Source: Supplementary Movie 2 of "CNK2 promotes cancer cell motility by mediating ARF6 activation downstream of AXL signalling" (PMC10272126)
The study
The authors use human cancer cell lines, here U2OS osteosarcoma cells, to test whether CNK2 and the proteins that bind it have a role in cell motility. They deplete CNK2 with an shRNA and add back shRNA-insensitive GFP-CNK2A, normal or mutated.

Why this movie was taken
It compares CNK2A mutants altered in different binding regions. Confluent cells on either side of a culture insert face a cell-free gap once it is removed. Phase contrast, 10x objective; no fluorescence is shown. Nine labelled panels. Top: shNT (non-target control), shCNK2, shCNK2 + GFP-CNK2A WT. Middle: shCNK2 + E64R/E68R (SAM domain), ΔQQD (CRIC region), G228S/M229S (PDZ domain). Bottom: shCNK2 + L955P (CRAC region), TLK/AAA (CRAC region), ΔPBM (C-terminal PDZ-binding motif removed). The clock (h:min) runs from 00:00 to 36:00. Images were taken every 5 min according to the methods; the interval between movie frames is not stated. No scale bar is visible.

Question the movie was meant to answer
How does the cell-free gap change over time in each condition, and do the panels differ?

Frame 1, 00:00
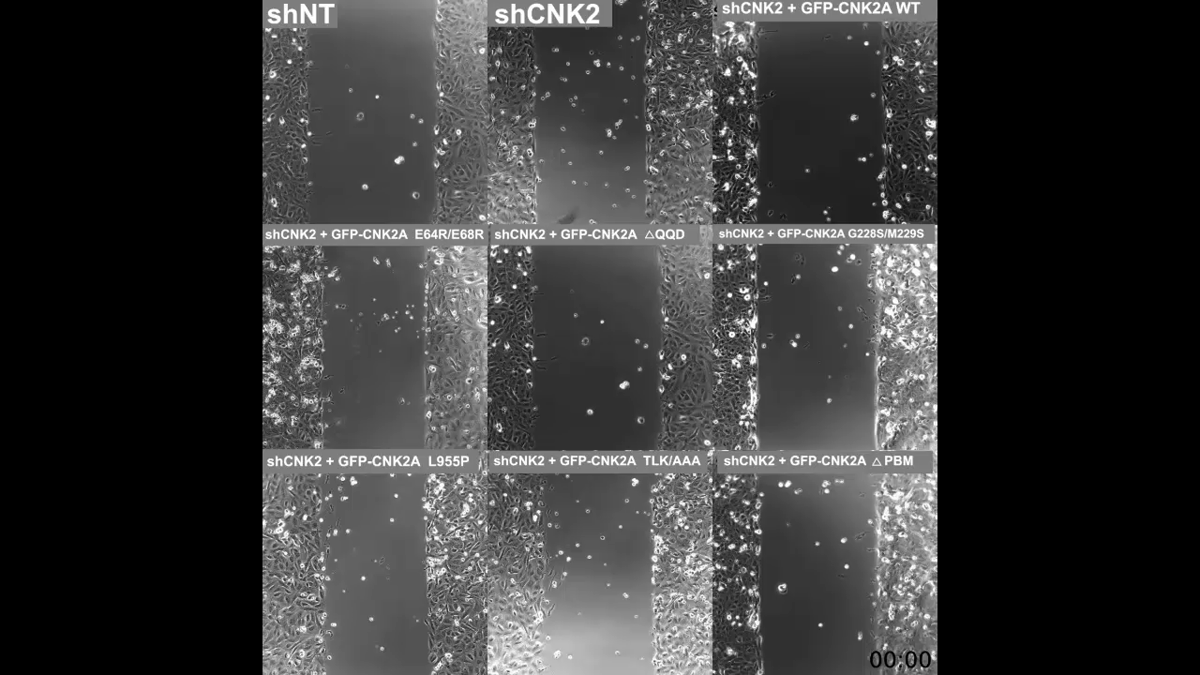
U2OS cells form crowded sheets on either side of a strip the insert kept bare. Lifting the insert leaves a free edge without scraping the cells. Known from other work, cells at such an edge lose contact on one side, polarise, extend Rac- and Arp2/3-driven lamellipodia, grip the substrate through integrins and pull forward with actomyosin, while followers move into the space behind. Over 36 h, division can also help fill the gap.

CNK2 is a scaffold, with no enzymatic activity of its own, that brings signalling proteins together, often near membranes. Depleting it asks whether motility needs it; adding back CNK2A altered in the SAM, CRIC, PDZ or CRAC region, or lacking the PDZ-binding motif, asks which contacts matter.

At 00:00 migration has barely begun: the edges are nearly straight, still shaped by the insert, and few flattened cells lie in the gaps. The bright, round cells are probably loosely attached, dying or mitotic. Gaps are not equally wide, narrower in E64R/E68R and L955P than in shNT, so edge advance will be a fairer measure than closure time. The shNT and ΔQQD panels show the same pattern of loose cells and edges, so they may be one field and not independent evidence.

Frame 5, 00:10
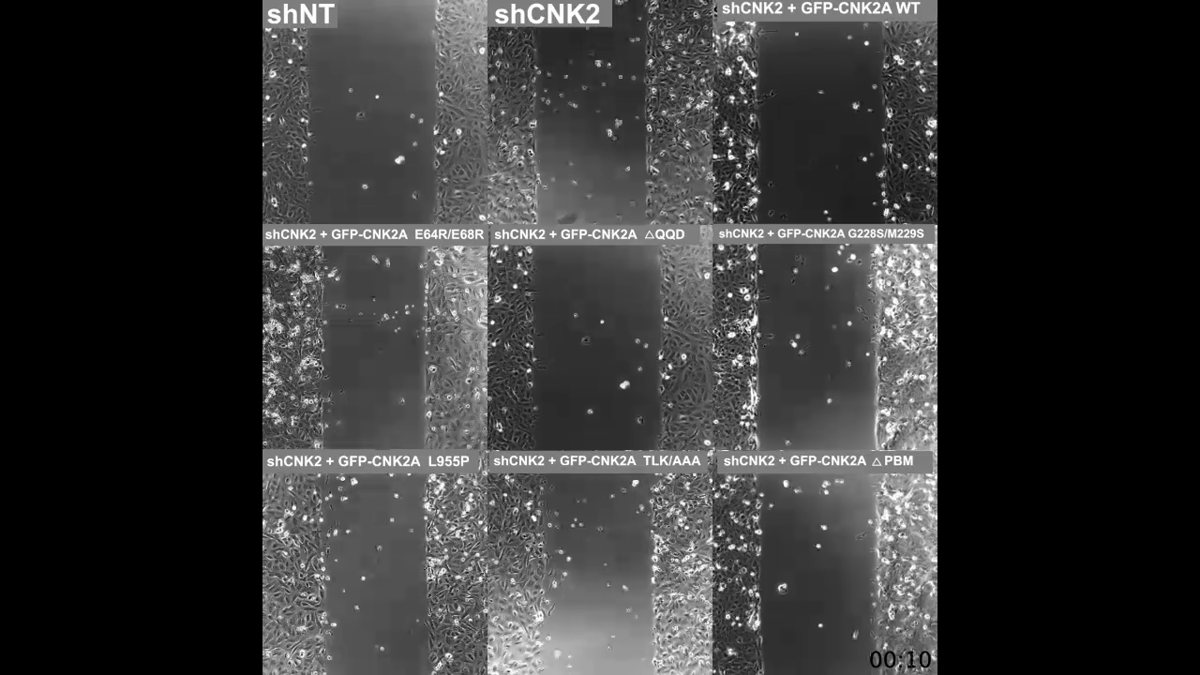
The sheets have not measurably advanced in any panel. That is expected this early: in other studies crawling cells of this type move only tens of micrometres per hour, so ten minutes yields less than a cell length, and edge cells are probably still building protrusions and adhesions. No difference between CNK2 conditions can be read yet.

What has changed is the loose cells. In shCNK2 and TLK/AAA many have shifted or left the gap, too far for crawling, so they are probably unattached and carried by the medium. This is not CNK2-dependent motility. In shNT, two round cells in the gap have lost much of their bright halo and look darker and less regular, while neighbours stay bright. They may be gripping the substrate and starting to flatten, though settling or dying cells could look similar.

The same two cells change identically in ΔQQD, strengthening the suspicion that shNT and ΔQQD show one field.

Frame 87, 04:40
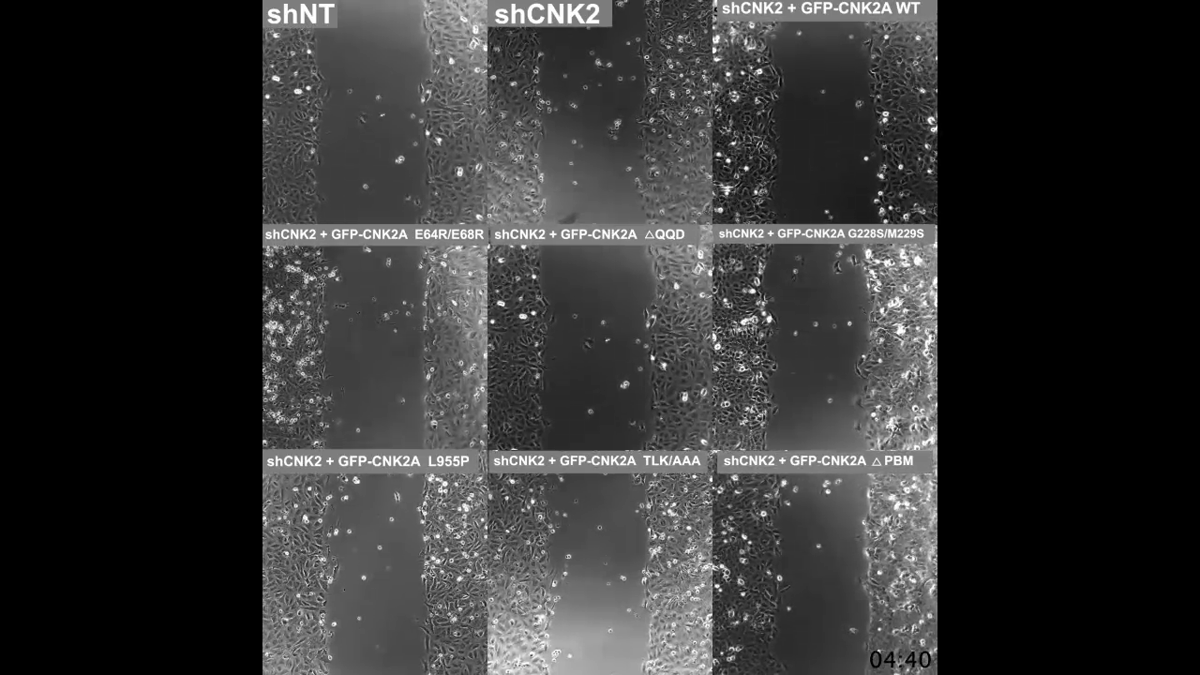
The sheets have now started to migrate. The straight insert-shaped edges barely move for the first hour, then pick up speed and become scalloped as some edge cells push ahead of their neighbours, clearest in G228S/M229S. This lag is probably the time edge cells need to polarise and build lamellipodia and adhesions, which are too fine to resolve here. The cells behind stay packed against the front, so the sheet moves as a whole, helped by followers.

Edge advance already differs between panels. ΔPBM and WT add-back have closed about a quarter and a fifth of their gaps, shNT and G228S/M229S about a sixth and TLK/AAA about a tenth. shCNK2 and L955P have barely begun, and E64R/E68R has not moved. This fits a need for CNK2 and its SAM and CRAC contacts, but it is early, with one field each and unequal cell density.

ΔQQD again matches shNT cell for cell, so it should not be counted as independent rescue. Each of the two loose shNT cells that lost its halo has become a pair of bodies, some elongated. They had probably rounded for division, and the daughters are now gripping the substrate and spreading.

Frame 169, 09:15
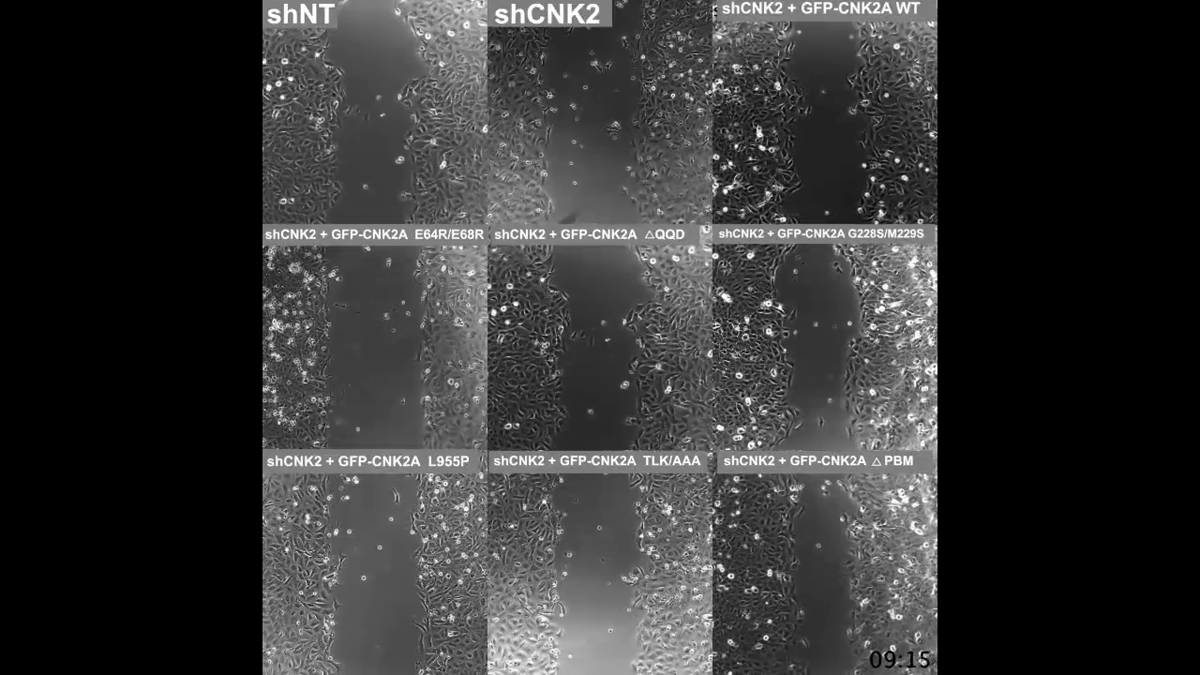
The sheets are now migrating steadily rather than starting up: fronts keep their cells packed behind them as they advance, consistent with collective crawling. Broad bulges replace the small scallops, in shNT and G228S/M229S especially, so neighbouring groups of cells advance at different rates.

The ranking has shifted. shNT and G228S/M229S now match WT and ΔPBM in speed, each having closed about a third to two-fifths of the gap left at 04:40. TLK/AAA and shCNK2 advance at somewhat less than half that speed and L955P at about a quarter of it, so L955P was late rather than stationary. E64R/E68R still hardly moves. This strengthens the case that the SAM and CRAC contacts matter and the PDZ contact matters less, although the many rounded cells in E64R/E68R could reflect poor attachment.

An elongated cell has left one G228S/M229S front and crawls alone in the gap. The loose cells in shNT have kept their elongated shape as the front closes on them, so they are attached and spread. ΔQQD still duplicates shNT.

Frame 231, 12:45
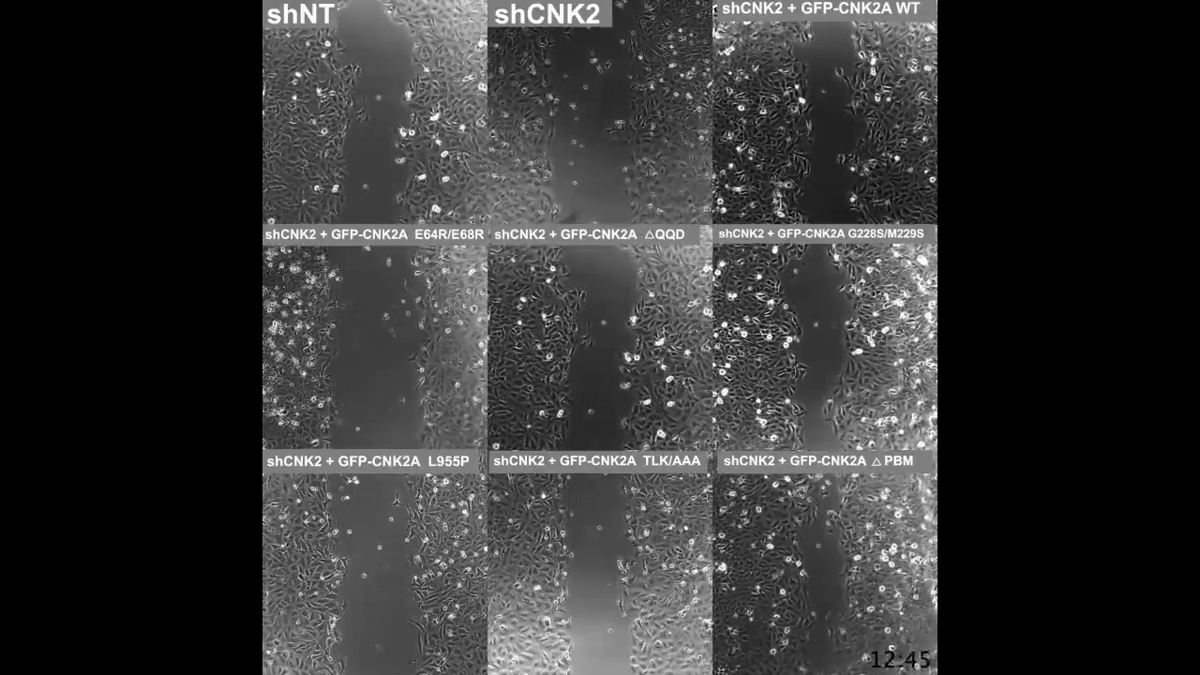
The sheets keep crawling inward, and ΔPBM is nearest closure: its fronts almost meet at one end, where elongated cells enter the remaining space, and about half the gap left at 09:15 has gone. WT has lost about a third, so losing the PDZ-binding motif does not visibly hinder advance.

TLK/AAA has sped up: it loses about a quarter of its gap, between G228S/M229S at about a third and shNT at about a fifth, so this CRAC mutant is less impaired than it first looked. L955P does not join it. It loses only about a seventh, and several of its edge cells are drawn out into points instead of advancing as a packed front. shCNK2 and E64R/E68R lose about a tenth each, though the E64R/E68R edges have only recently begun to move. L955P and E64R/E68R therefore both look close to depletion alone, with attachment and density still possible confounders.

Within the shNT, WT and G228S/M229S sheets, bright round cells, some paired, come and go between views, probably mitoses; division may add cells behind the fronts. The rounded E64R/E68R clusters persist, better fitting loose or dying cells. The advancing front has nearly absorbed the lone G228S/M229S cell.

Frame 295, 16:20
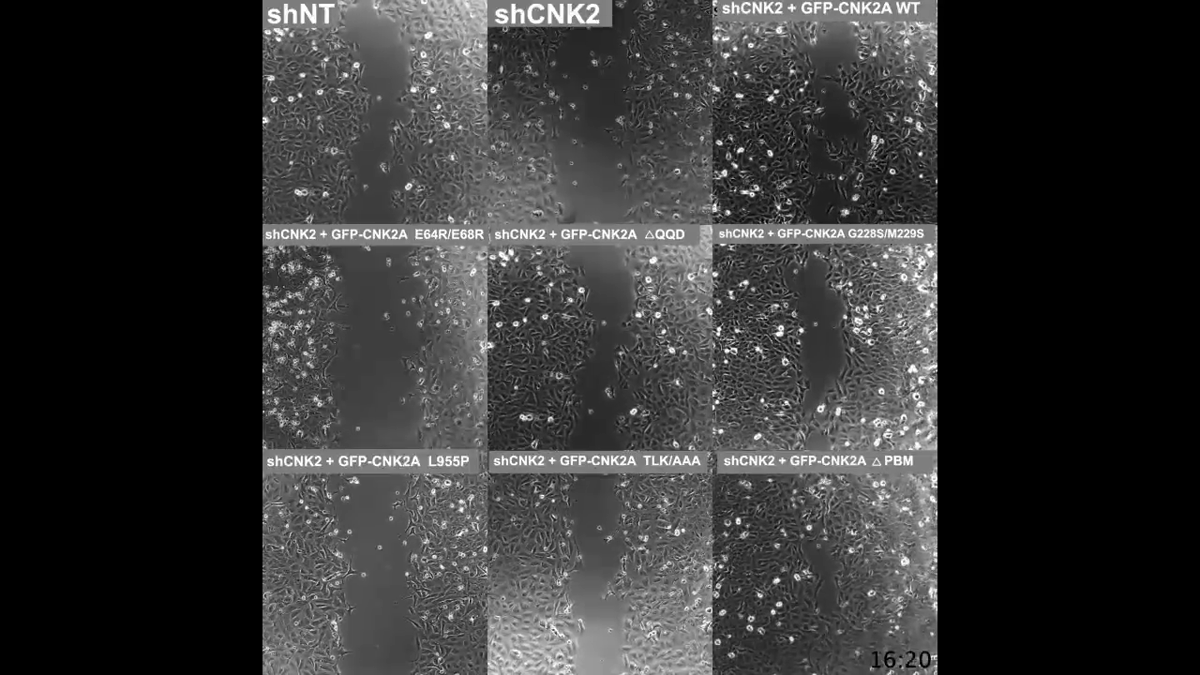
The WT and ΔPBM sheets have moved from advancing to merging. Opposing WT cells meet and bridge the gap at several levels, breaking it into separate pockets, while ΔPBM closes along more than half its length, leaving one dark pocket. The cells stay joined after meeting, as expected if they lose their free edge and contact slows their protrusions; those contacts are not resolved here. Losing the PDZ-binding motif still does not hinder advance.

G228S/M229S fronts have begun to join near one end, leaving a lens-shaped gap, so PDZ disruption also looks tolerated. shNT narrows to a neck where its fronts are still about two cell lengths apart. TLK/AAA closes about a fifth of what remained, but its gap stays open along its length.

L955P and shCNK2 each close only about a seventh and now have gaps of similar width, so L955P adds little to depletion alone. E64R/E68R closes less than a tenth. The SAM mutant and L955P therefore both look unable to replace CNK2 so far, while TLK/AAA partly can. ΔQQD still copies shNT. Bright round cells keep appearing and disappearing within the faster sheets, again probably mitoses.

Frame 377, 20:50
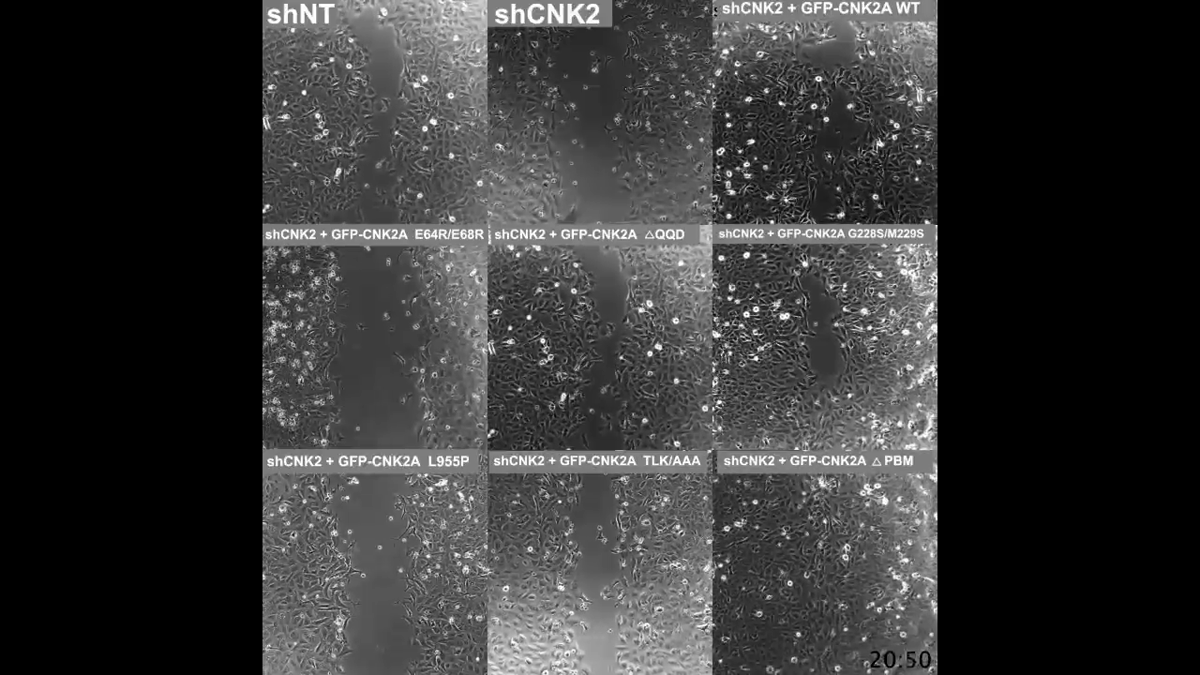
The ΔPBM sheets have fused into one continuous layer, with no bare strip left and the cells still packed, so losing the PDZ-binding motif does not prevent full closure. WT add-back lags behind it: WT cells have filled much of the gap between their bridges, but pockets remain.

G228S/M229S cells close their opening from both ends as well as from the sides, cutting it to less than half. Elongated cells reach in from one side, pinching it at a waist, which looks more like crawling and bridging than an even actin purse-string contraction, though actin is not imaged. shNT cells now join or nearly join at the neck, and ΔQQD still copies them.

TLK/AAA fronts close about a quarter of their remaining gap but have not met. L955P, shCNK2 and E64R/E68R each close only about a tenth or less, so the slow panels are not catching up. Their similar slowness argues against singling out the SAM contact: the SAM mutant and L955P both behave like cells without working CNK2, with the persistent rounded cells in E64R/E68R still a caveat.

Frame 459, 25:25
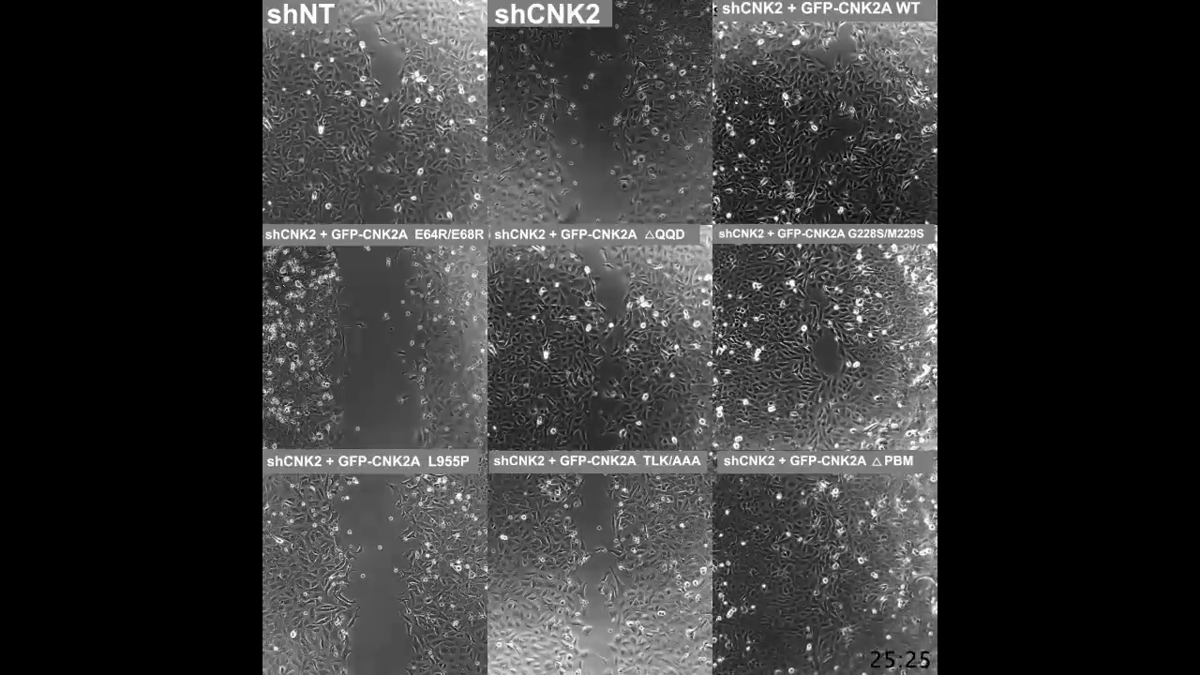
The faster sheets have moved from advancing fronts to closing isolated pockets. G228S/M229S cells finish pinching the waist seen earlier: elongated cells join across it, splitting the opening in two. The smaller pocket then nearly fills, while the larger shrinks to a smooth oval. Cells at its ends point toward it, which favours crawling into the free space. The smooth rim keeps a purse-string contribution possible, so I was too quick to discount one.

WT cells shrink their pockets without sealing them: the central one is still clearly bare, and a reduced opening remains near one end. shNT cells have consolidated their bridge and filled much of the space beyond it, and ΔQQD still copies them.

TLK/AAA fronts now meet or nearly meet at one level through a chain of elongated cells, so this CRAC mutant slows closure without blocking it. L955P and shCNK2 gain only a little, so the two CRAC mutants are not equivalent here. E64R/E68R does not advance at all in this interval: its slow movement has stalled. shCNK2 has fewer rounded cells than E64R/E68R, so rounding alone need not explain slow closure.

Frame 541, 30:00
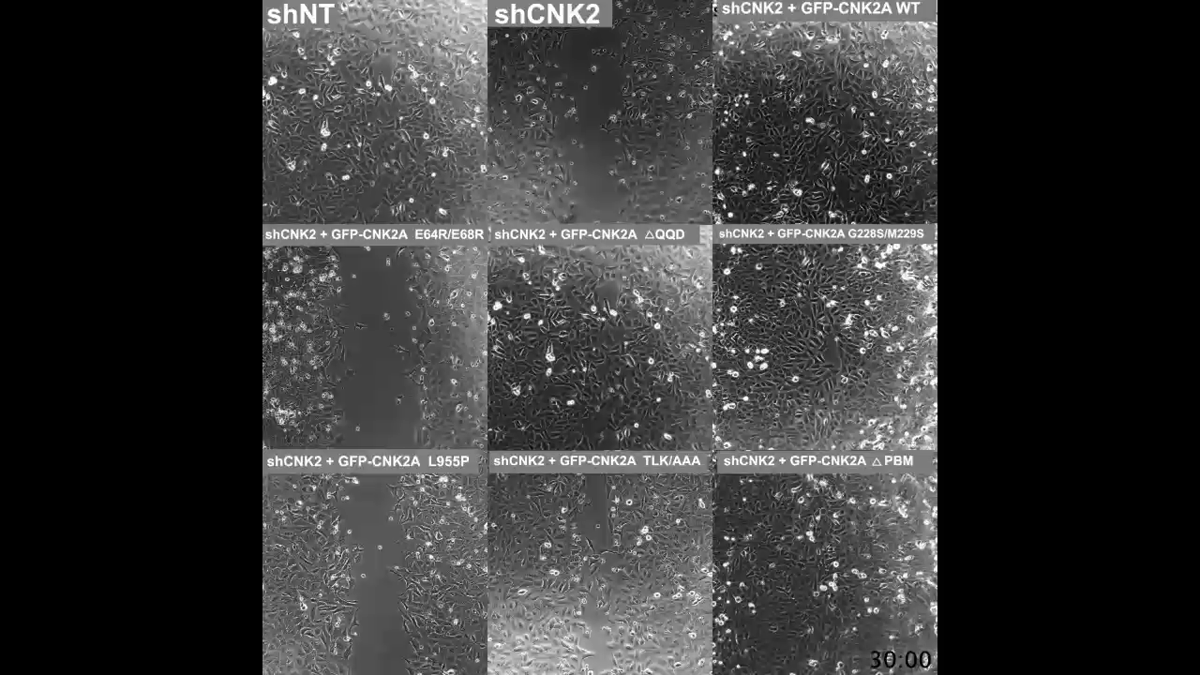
The WT, shNT and G228S/M229S sheets are sealing their last openings. WT cells fill theirs, leaving an almost continuous layer, and shNT cells shrink theirs to a small patch, as ΔQQD again does identically. The G228S/M229S oval shrinks slowly, then narrows to a slit, losing width much more than length. Elongated cells on one side point into it and its rim turns angular, so crawling is the better explanation and my purse-string suggestion is weaker, though actin remains unseen.

TLK/AAA cells consolidate their bridge and fill much of the space beyond it, leaving narrowed openings near both ends: delayed closure, not blocked. shCNK2 and L955P keep creeping, closing roughly a tenth or a little more of what remained, while E64R/E68R stays essentially stalled. Depleted cells, alone or with either of these mutants, remain far from closure.

Bright round cells, some paired, keep turning over in the closed ΔPBM layer. They are probably mitoses, suggesting division continues after closure, though some could be detaching from crowding.

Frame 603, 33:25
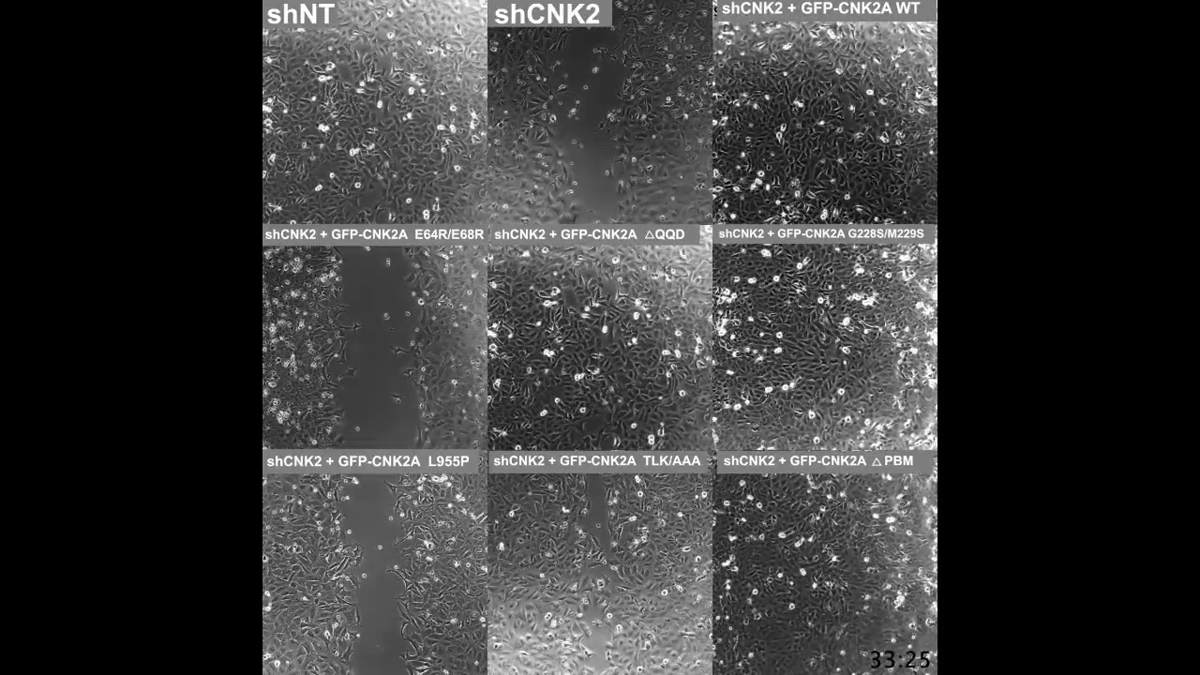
The G228S/M229S sheets complete their closure: the slit fills progressively until no clear bare strip remains, at most a trace. The cells beside it stay elongated and aimed at the seam as it fills, further support for crawling. PDZ disruption therefore delays closure relative to ΔPBM but does not prevent it. WT cells now form an essentially continuous layer, while shNT retains only small, faint sparse areas, again shared by ΔQQD.

TLK/AAA cells keep narrowing the openings on either side of their bridge, though both persist. L955P and shCNK2 edges still creep, each closing about a tenth of what remained. E64R/E68R edges stay where they were, although a few isolated cells with pointed extensions lie at or ahead of them. Some of these cells can therefore attach and protrude, so poor attachment cannot be the whole explanation; weak persistence or poor follower movement is possible.

Division continues without a free edge: in the closed ΔPBM layer single cells round up, split into two and flatten again within about an hour.

